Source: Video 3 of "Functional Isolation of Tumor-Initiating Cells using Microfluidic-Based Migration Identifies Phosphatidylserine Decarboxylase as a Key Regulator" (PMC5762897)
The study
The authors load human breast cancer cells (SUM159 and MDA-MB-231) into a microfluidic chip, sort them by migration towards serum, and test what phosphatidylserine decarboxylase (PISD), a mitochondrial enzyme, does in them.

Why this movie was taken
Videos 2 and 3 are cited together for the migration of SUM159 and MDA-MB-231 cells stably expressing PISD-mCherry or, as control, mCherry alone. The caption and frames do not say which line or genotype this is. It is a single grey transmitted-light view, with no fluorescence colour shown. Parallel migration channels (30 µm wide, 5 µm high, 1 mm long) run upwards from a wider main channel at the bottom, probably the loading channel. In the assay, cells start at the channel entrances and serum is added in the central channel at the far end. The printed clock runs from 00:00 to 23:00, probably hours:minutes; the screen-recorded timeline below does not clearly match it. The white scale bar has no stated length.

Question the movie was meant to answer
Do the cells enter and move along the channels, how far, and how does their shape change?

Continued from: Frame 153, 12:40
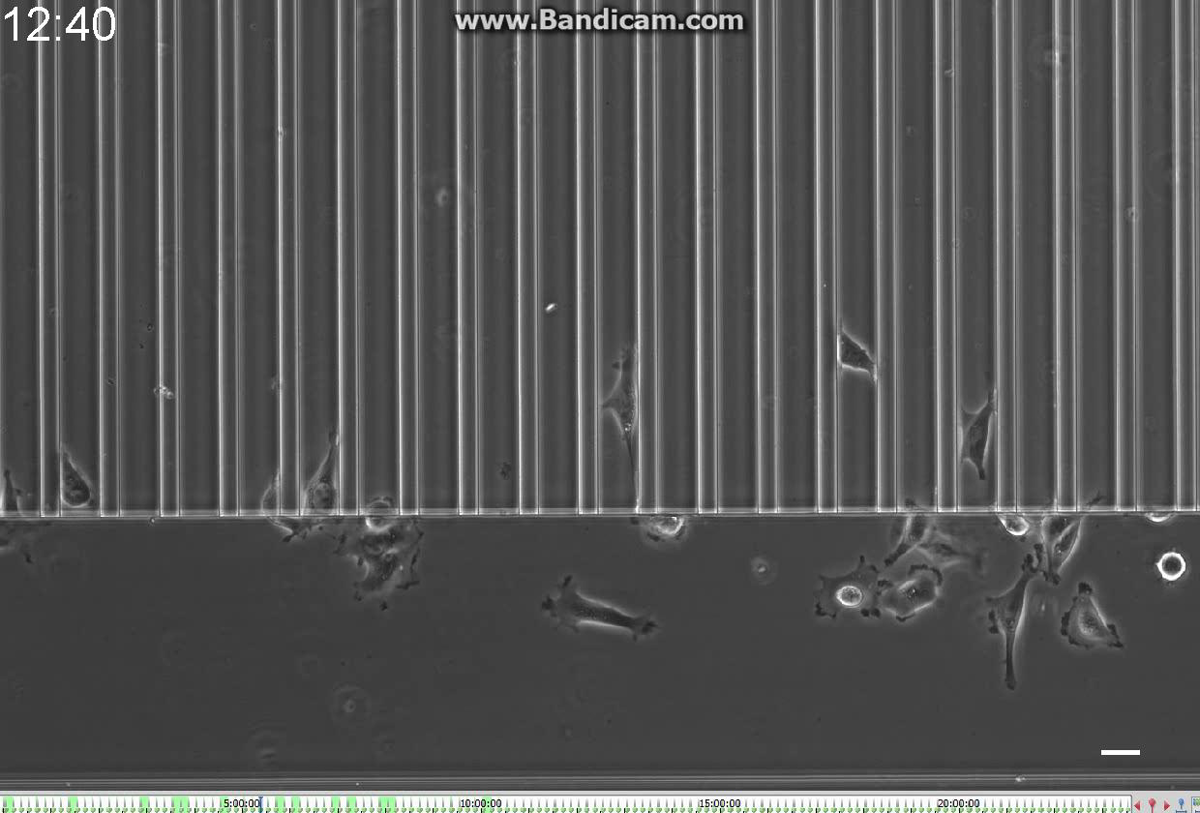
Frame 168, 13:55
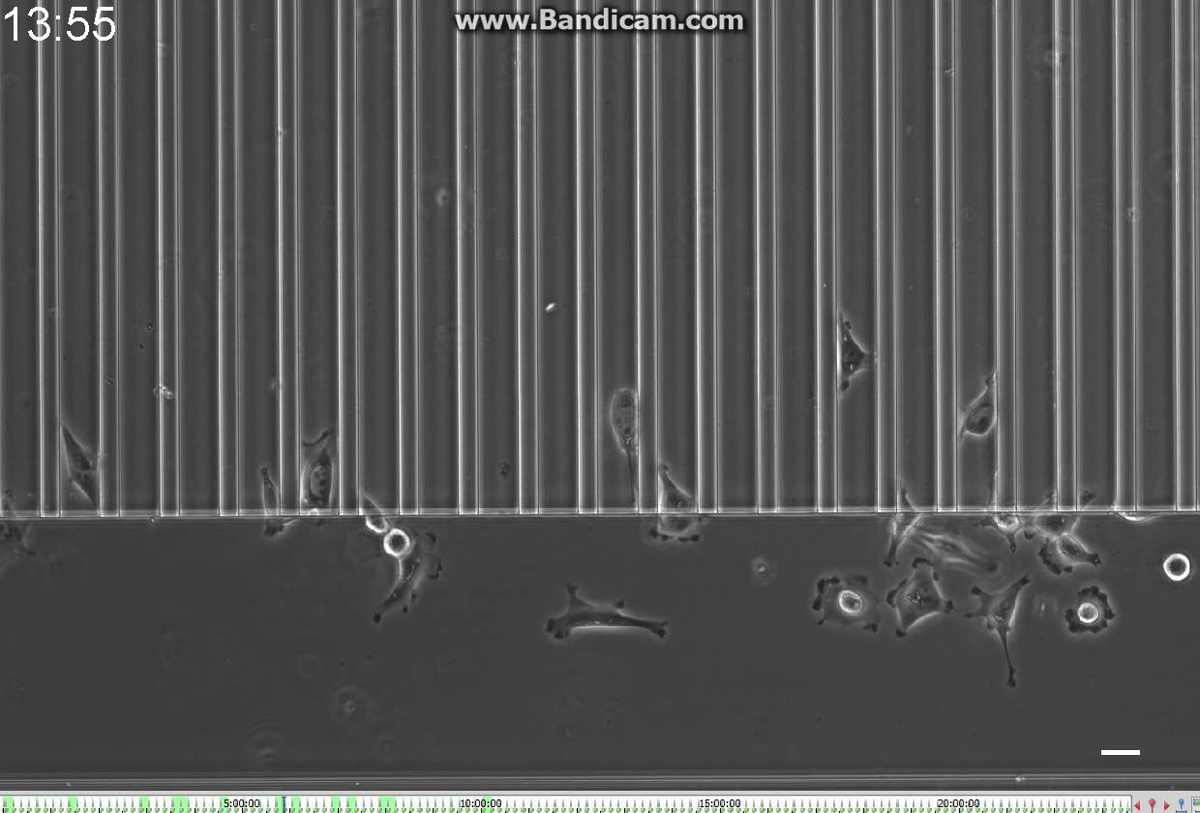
Invasion continues mainly through new entry and rear retraction, while cells already inside gain little ground. The rounded cell at the central entrance flattens, pushes a front inside by 13:30 and reaches over one channel width by 13:55, its body still straddling the mouth. On the left, one cell's body broadens inside its channel. The right-hand cell keeps its wall-anchored front and draws its rear up about one channel width after 13:30, probably through rear adhesion release and actomyosin contraction.

Progress is also lost: the central cell stretches along its wall until 13:30, then pulls its front back about a channel width into an oval body with a thin tail. At the left edge of the field, a cell that had been partly inside is back in the main channel by 13:30. The leader only changes shape between walls.

A sphere appears in the left-hand group by 13:55, where a spread cell had rounded beside its neighbours at 13:30, possibly entering mitosis. The far-right sphere remains undivided, but through only four pictures, about half an hour on the recorder's timeline, so an ordinary mitosis is still likely. A nearby cell contracts within a ragged skirt; another with that shape has not divided either, so it need not signal mitosis.

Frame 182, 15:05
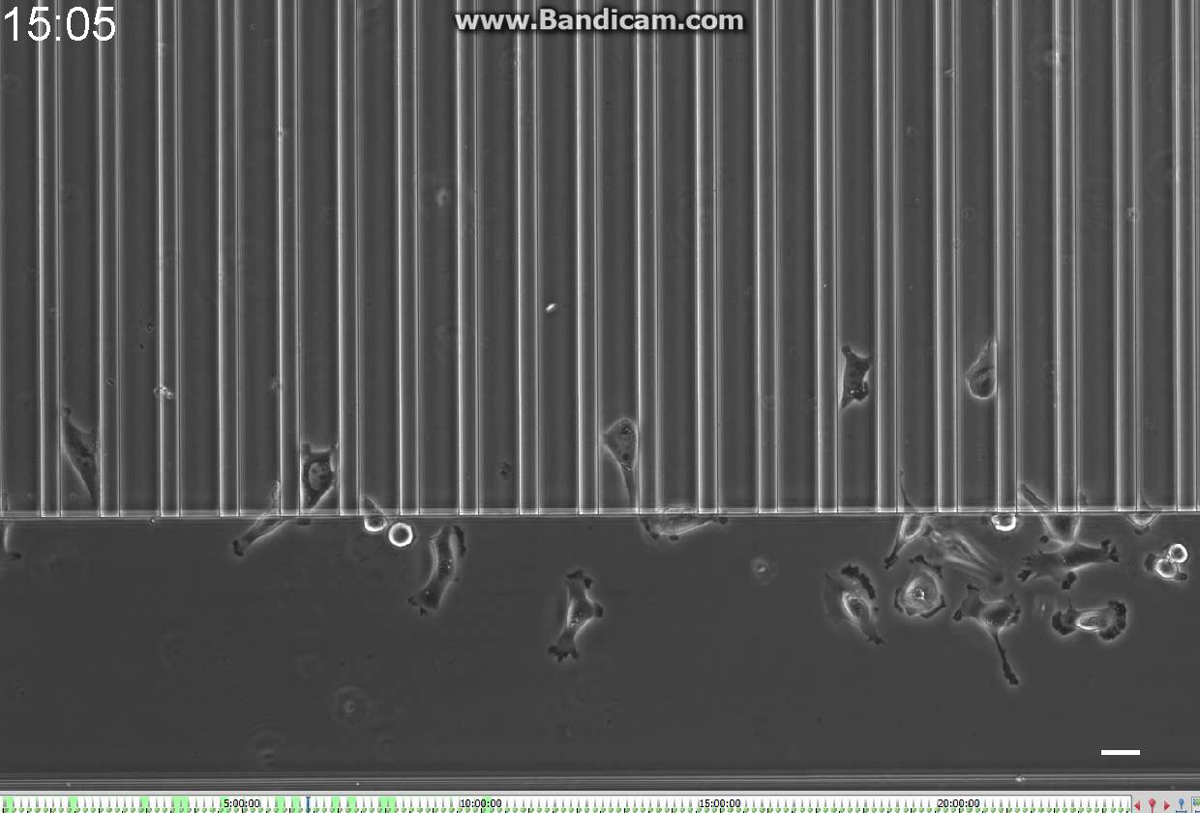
The cells are gaining and losing ground in about equal measure. The right-hand cell completes a productive step: it stretches along its wall (14:20 to 14:45), then contracts by 15:05 with its front about three-quarters of a channel width higher and its rear almost one width higher. Its front grip evidently held while the tail released. It is now level with the leader, which has slipped back by about three-quarters of a channel width at its front. The central cell also retracts further.

Even entry with part of the body is reversible: the cell straddling the central mouth reaches farther in at 14:20, then withdraws by 14:45 and spreads along the wall. A left-hand probe withdraws too. Contractility or weak adhesion probably overrides any serum cue in these cells.

The far-right sphere was mitotic: it has split by 14:45, and one daughter shows a ragged edge by 15:05. It had been round for over two printed hours but only about 40 to 60 minutes on the recorder's timeline; mitosis averages 45 minutes in other mammalian lines (PMC5077699), so nothing here needs a slow mitosis. Both skirted cells respread undivided, so theirs was reversible contraction. The left-hand sphere remains undivided.

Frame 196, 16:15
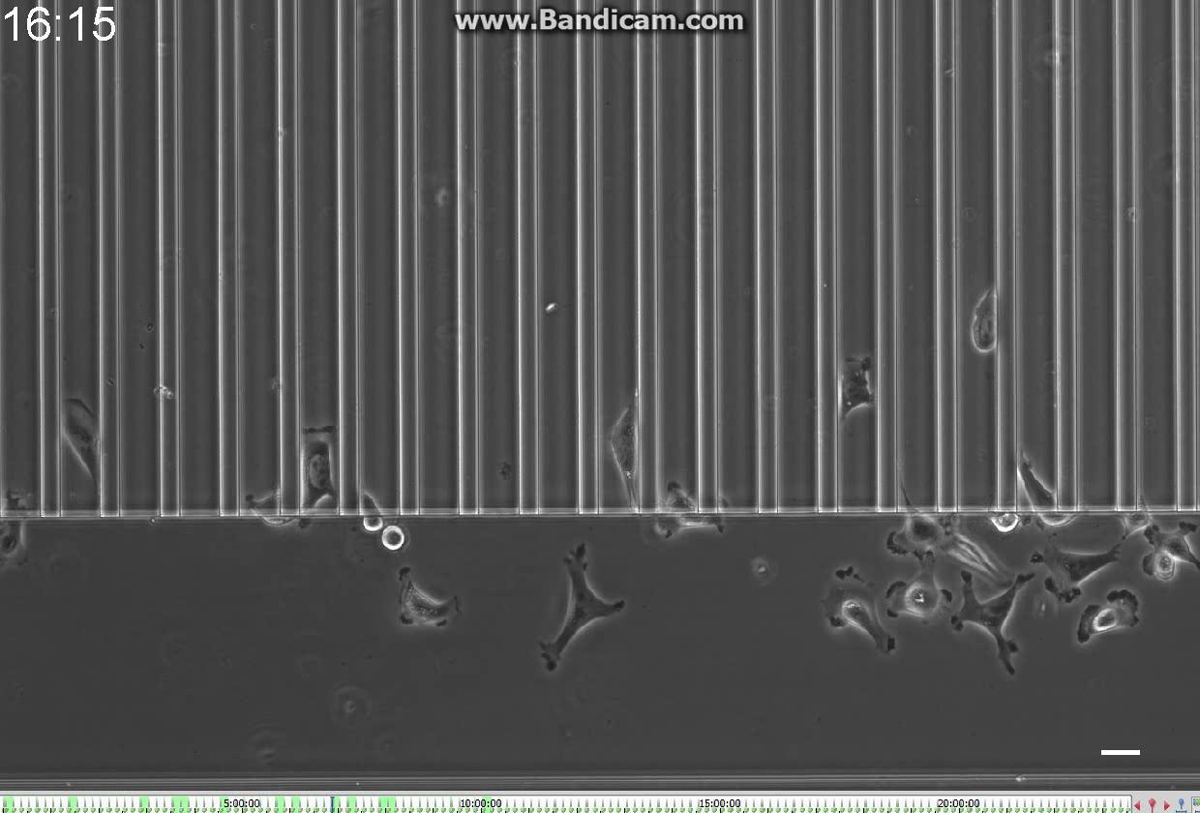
Directed crawling is now clearest in the right-hand cell, which becomes the new leader. Its front and rear both climb a little over one channel width, roughly 30 µm/h by the printed clock or 70 µm/h by the recorder's timeline. That only matches the first leader's best early stretch, but it is done differently: the cell stays a compact oval along one wall instead of stretching and contracting, so protrusion and rear release are probably well coupled. The former leader extends a tapered front by 15:30, then contracts and ends slightly lower. Since both face the same geometry, differences in polarity or adhesion may explain this better than the channel does.

Another right-hand cell, whose wedge had only probed its channel, pulls much of its body inside between 15:30 and 16:15. The central cell re-extends along its wall by about half a channel width, and the cell that withdrew from the central mouth is probing again.

In the main channel, the lone daughter stretches into three arms, suggesting competing fronts. The far-right mitotic daughters re-adhere, one faster than the other, while the left-hand sphere remains undivided.

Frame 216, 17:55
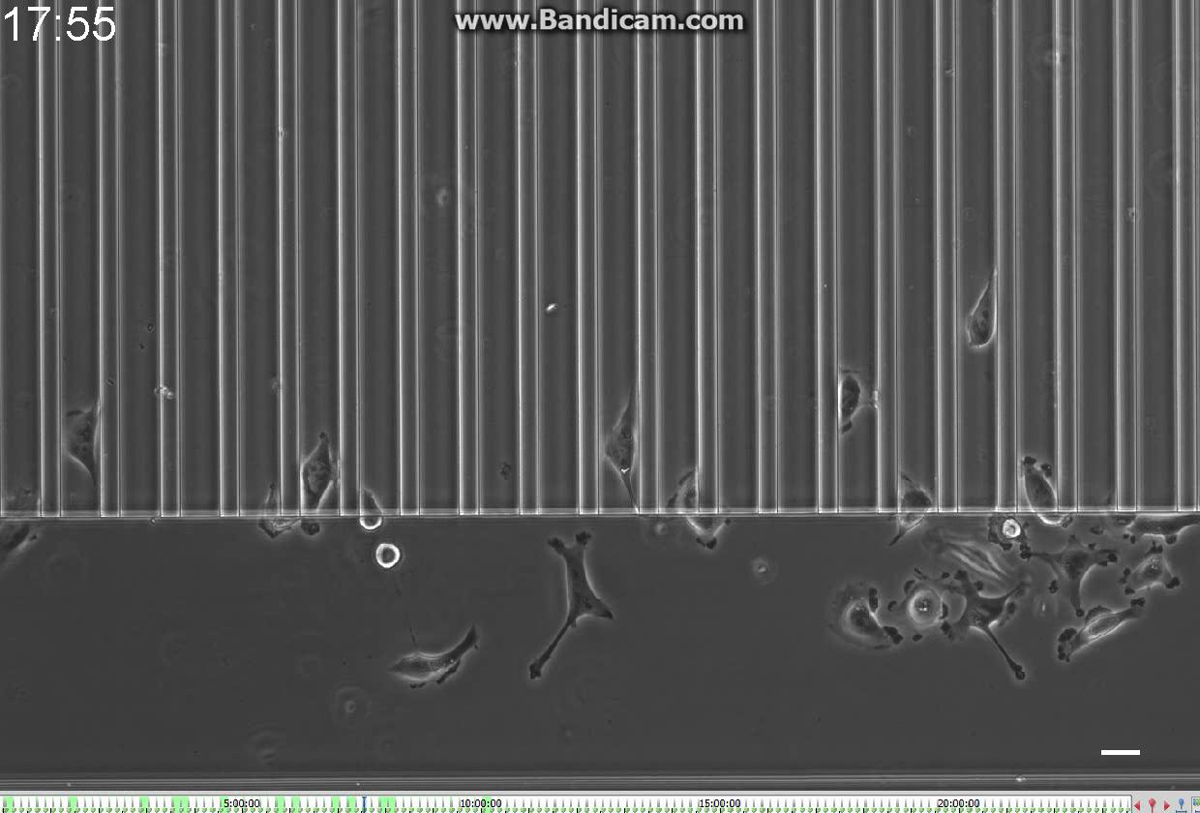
The channel cells are mostly changing shape without gaining ground, so the leader's run was only a burst. Its body stays at about the same height while its front tapers along the wall, gaining about half a channel width. Ruffles appear at its lower end at 17:30 and are gone by 17:55, so a second front may briefly have opposed the first. The former leader pulls off its broad front and slips slightly lower, braced between the walls, and a left-hand cell loses its blunt front and re-forms a narrow one.

New entry is quick: a right-hand cell with only a thin probe inside widens it by 17:30, and by 17:55 much of its body has followed. The central-mouth cell is also re-entering.

In the main channel, a cell below the left-hand group crawls about 1.5 channel widths away from the entrances, trailing a thin probable retraction fibre. At roughly 25 µm/h by the printed clock, or 60 by the recorder's timeline, it is fully motile but heading away from serum. The far-right daughters have spread. The left-hand sphere drifts off the wall, still undivided after about 100 minutes on the recorder's timeline, over twice a usual mitosis, making weak attachment or mitotic arrest more likely.

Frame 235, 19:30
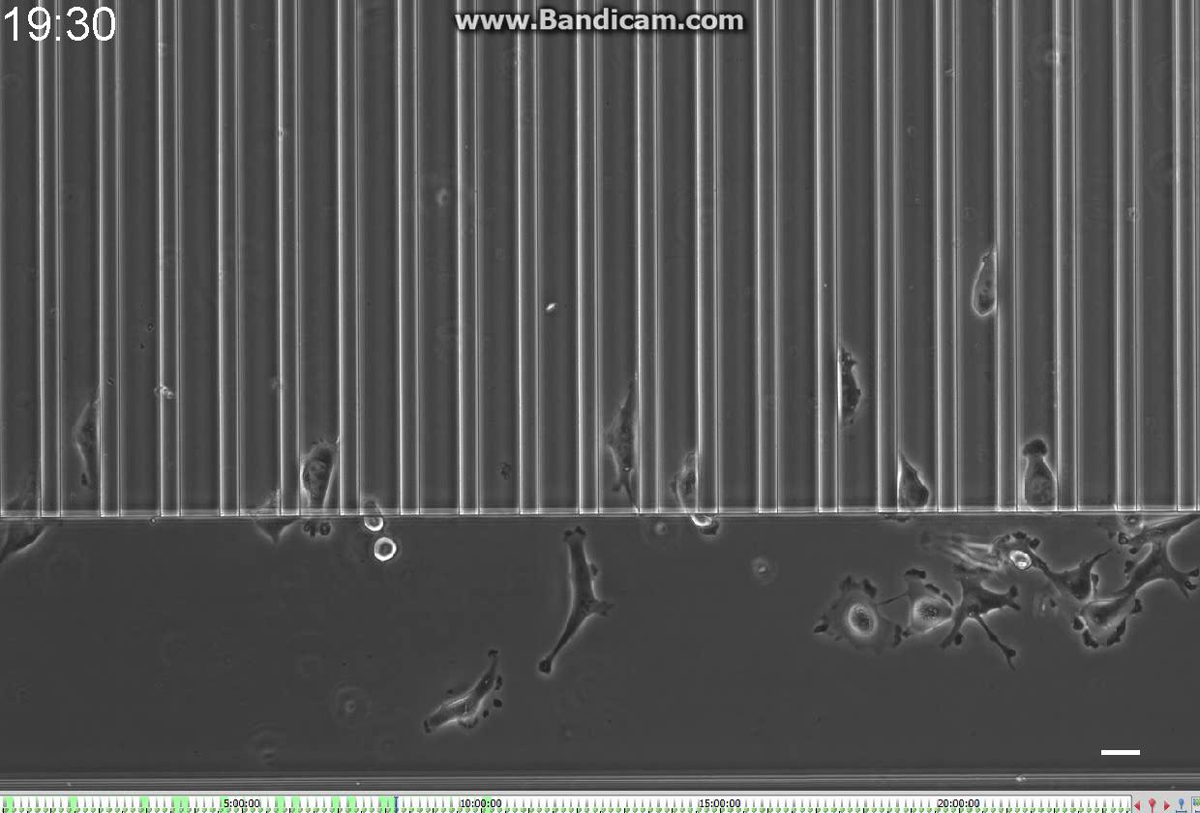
The channel cells are now turning earlier front extension into whole-body advance, mainly by freeing their rears. The leader keeps its tapered front on one wall while a small competing protrusion comes and goes at its lower end. By 19:30 that end has been pulled in, leaving a compact oval with its front about half a channel width higher and its rear about three-quarters. This resembles loss of an opposing rear protrusion followed by actomyosin retraction, at roughly 11 µm/h for the body by the printed clock.

The former leader detaches its thin strand from the opposite wall by 18:20, resorbs its side protrusions and extends along one wall, regaining about half a channel width. Two right-hand cells draw their rears inside; one first fans out a ruffling front, then narrows behind a blunt tip. The central-mouth cell is mostly in, its rounded rear still at the entrance.

In the main channel, cells still leave the entrances: the roaming cell crawls another channel width or so away, and a bright, rounded but ruffling right-hand cell moves about three-quarters of a width off the wall. Two right-hand cells raise their centres within skirts; one flattens again without dividing. The left-hand sphere still has not divided.

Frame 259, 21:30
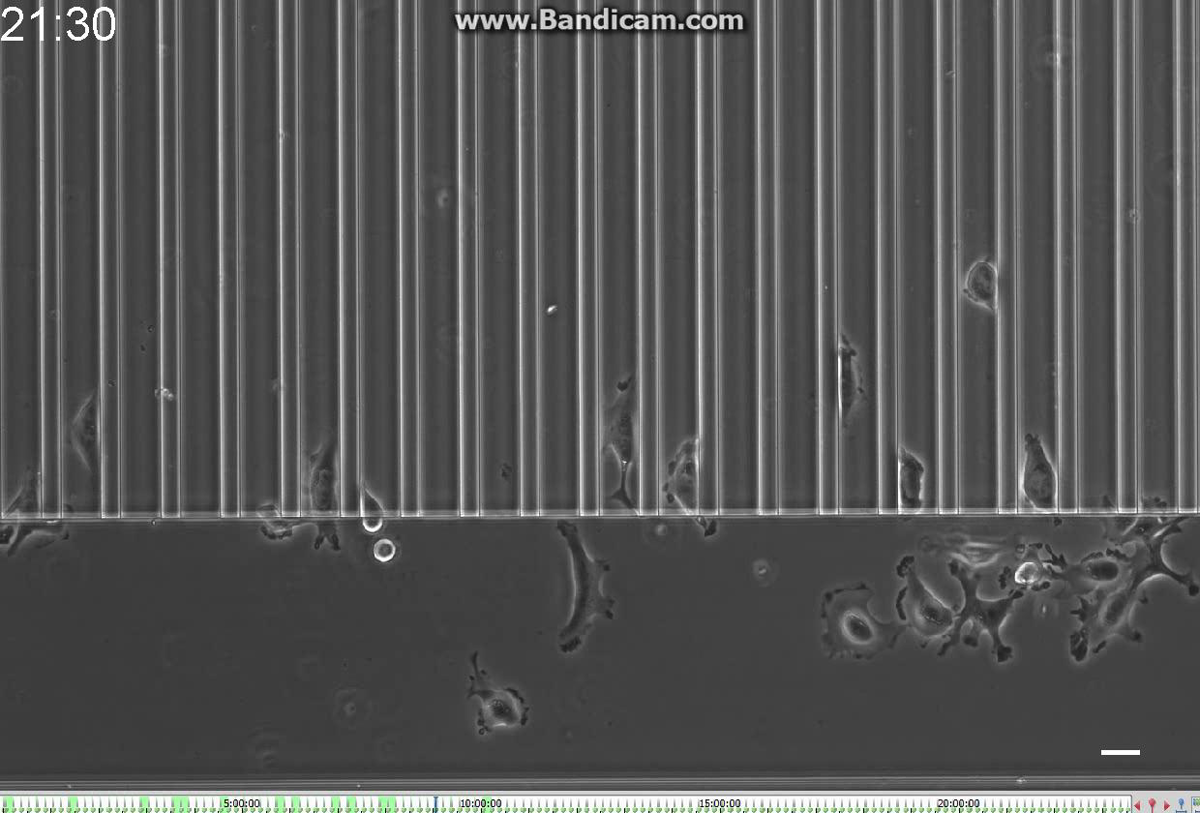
The channel cells are alive with edge activity but make almost no headway, so protrusion is not being converted into travel. The leader loses its tapered front between 20:20 and 21:05 and becomes a broad body against one wall, its centre at the same height, probably because front adhesions failed and polarity is resetting. The blunt-tipped right-hand cell keeps reshaping its front without leaving the mouth; its neighbour withdraws its front by 19:55, then regrows it.

The central-mouth cell does gain: its rounded rear flattens and more body enters, though a ragged foot still anchors it outside. On the left, by contrast, a cell spreads its rear back into the main channel, undoing part of its entry.

The roaming cell stretches until 20:40, then collapses into a raised body by 21:05, ending its run. The lone daughter shortens a long arm by 20:20 and a star-shaped right-hand cell does so by 20:40, probably through adhesion release and actomyosin recoil. No cell visibly divides.

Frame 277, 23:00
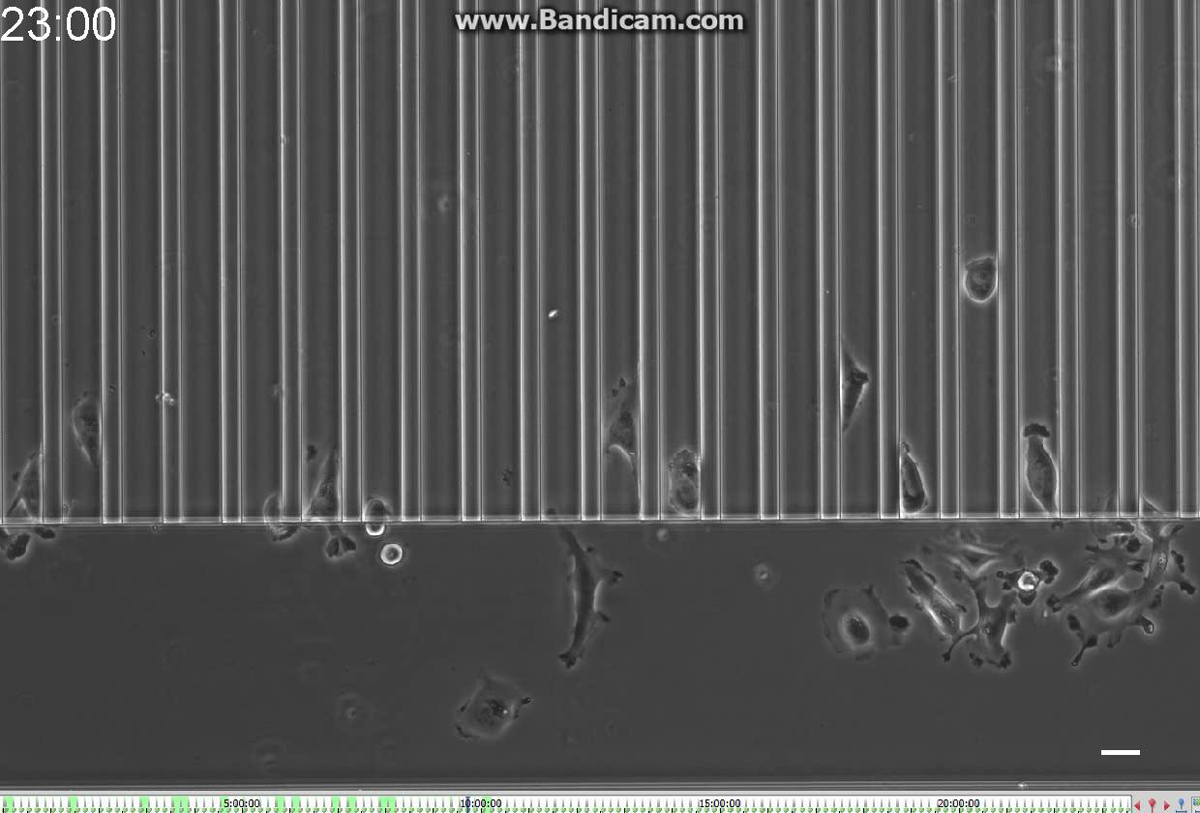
By the end of the movie, the cells are completing entry by freeing their rears, but travel inside the channels remains slow. The central-mouth cell shows this: its ragged foot outside lets go, and the cell becomes a compact body wholly inside, though its front gains nothing. The far-left cell moves its body in by over half a channel width, leaving feet outside.

The leader draws in its pointed rear by 22:00 and rounds up with little front gain, perhaps resetting polarity or preparing for mitosis. The former leader grows a spike, then a ruffle, toward the opposite wall instead of upward. Only the blunt-tipped cell clearly extends, by under half a channel width.

In the main channel, the collapsed roaming cell respreads, so its recoil was reversible. The left-hand sphere remains undivided.

About nine cells now lie at least partly inside, yet the leader is only about 200 µm up a 1 mm channel. Any serum guidance is therefore weak or poorly converted into travel; PISD's role cannot be judged without the matched genotype.

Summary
Breast cancer cells invade the low channels by extending an actin-driven front, pulling the thick body in, then freeing the rear; actin, myosin and adhesions are inferred, not seen. Cells first sat at the entrances and some divided (from 00:50), with daughters re-spreading by 01:30; one newborn daughter itself went on to invade. The first cell entered by 02:45 and was well clear of the mouth by 05:35, advancing in stretch-and-contract steps. Three cells were committed by 08:10, and more followed on both sides by 12:40, including one that had crawled up from the main channel.

Entry stayed reversible: one cell straddling the central mouth withdrew by 14:45, then re-entered and was wholly inside by 23:00. The first leader stalled from about 11:00. A right-hand cell overtook it, climbing in compact form between 15:05 and 16:15, then slowed and was rounded by 23:00. Other cells roamed the main channel, some away from the entrances, so any serum guidance looked local or weak. Walls probably provided extra grip.

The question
The movie clearly shows that these cells enter and move along the channels. None is clearly inside at 00:00, one is well inside at 05:35, and about nine are at least partly inside at 23:00. Travel is short: the farthest front reaches about 190 µm of 1 mm, and the first leader gains nothing between 12:40 and 23:00. Shapes alternate among wall-hugging spindles, compact ovals, blocks braced between walls (12:10) and rounded bodies (23:00). The channels themselves do not set this limit: in the companion Video 2, similar in layout, several cells pass 300 µm and some leave the view, though its line and genotype are also unlabelled and some cells start partly inside.

It answers only partly what drives this. Without a serum-free control, attraction is unproven; in an earlier similar chip, ovarian cancer cells moved directionally only with an attractant gradient (PMC4435023). With line and genotype unstated, PISD's effect cannot be judged. Rates depend on the clock: the printed time runs on while the picture is frozen, and 23 printed hours match only about 9.5 hours on the recorder's timeline, so true speeds are probably about 2.4 times the printed-clock values.

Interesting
1. Persistence, rather than entry, seems to limit invasion: bodies enter within a picture or two of committing, but extensions are often lost at contraction. Weak front adhesion or unstable polarity could explain this. Confidence is moderate. Image labelled actin and paxillin, vary wall coating, and titrate ROCK or myosin inhibitors with and without a serum gradient.

2. Cells reach the same speed in different ways. The new leader's compact run (15:05 to 16:15) only matched the first leader's early stretch-and-contract run (03:35 to 04:45); what differed was when each stopped. So shape may matter less than how long polarity lasts. This rests on two cells and the cause is a guess. Track many cells while imaging mitochondrial position, membrane potential and, if present, PISD-mCherry level.

3. Rounding has several outcomes. One far-right cell divided after about 40 to 60 minutes on the recorder's timeline, close to the 45-minute average mitosis of other lines (PMC5077699) and a hint that this timeline, not the printed clock, is right. A left-hand sphere never visibly divided in nearly four timeline hours after 13:55, which suggests arrest or poor attachment, and skirted cells respread undivided. Confidence is high for the outcomes, moderate for durations, low for causes. Image labelled histone and tubulin with a death dye and verified timing.

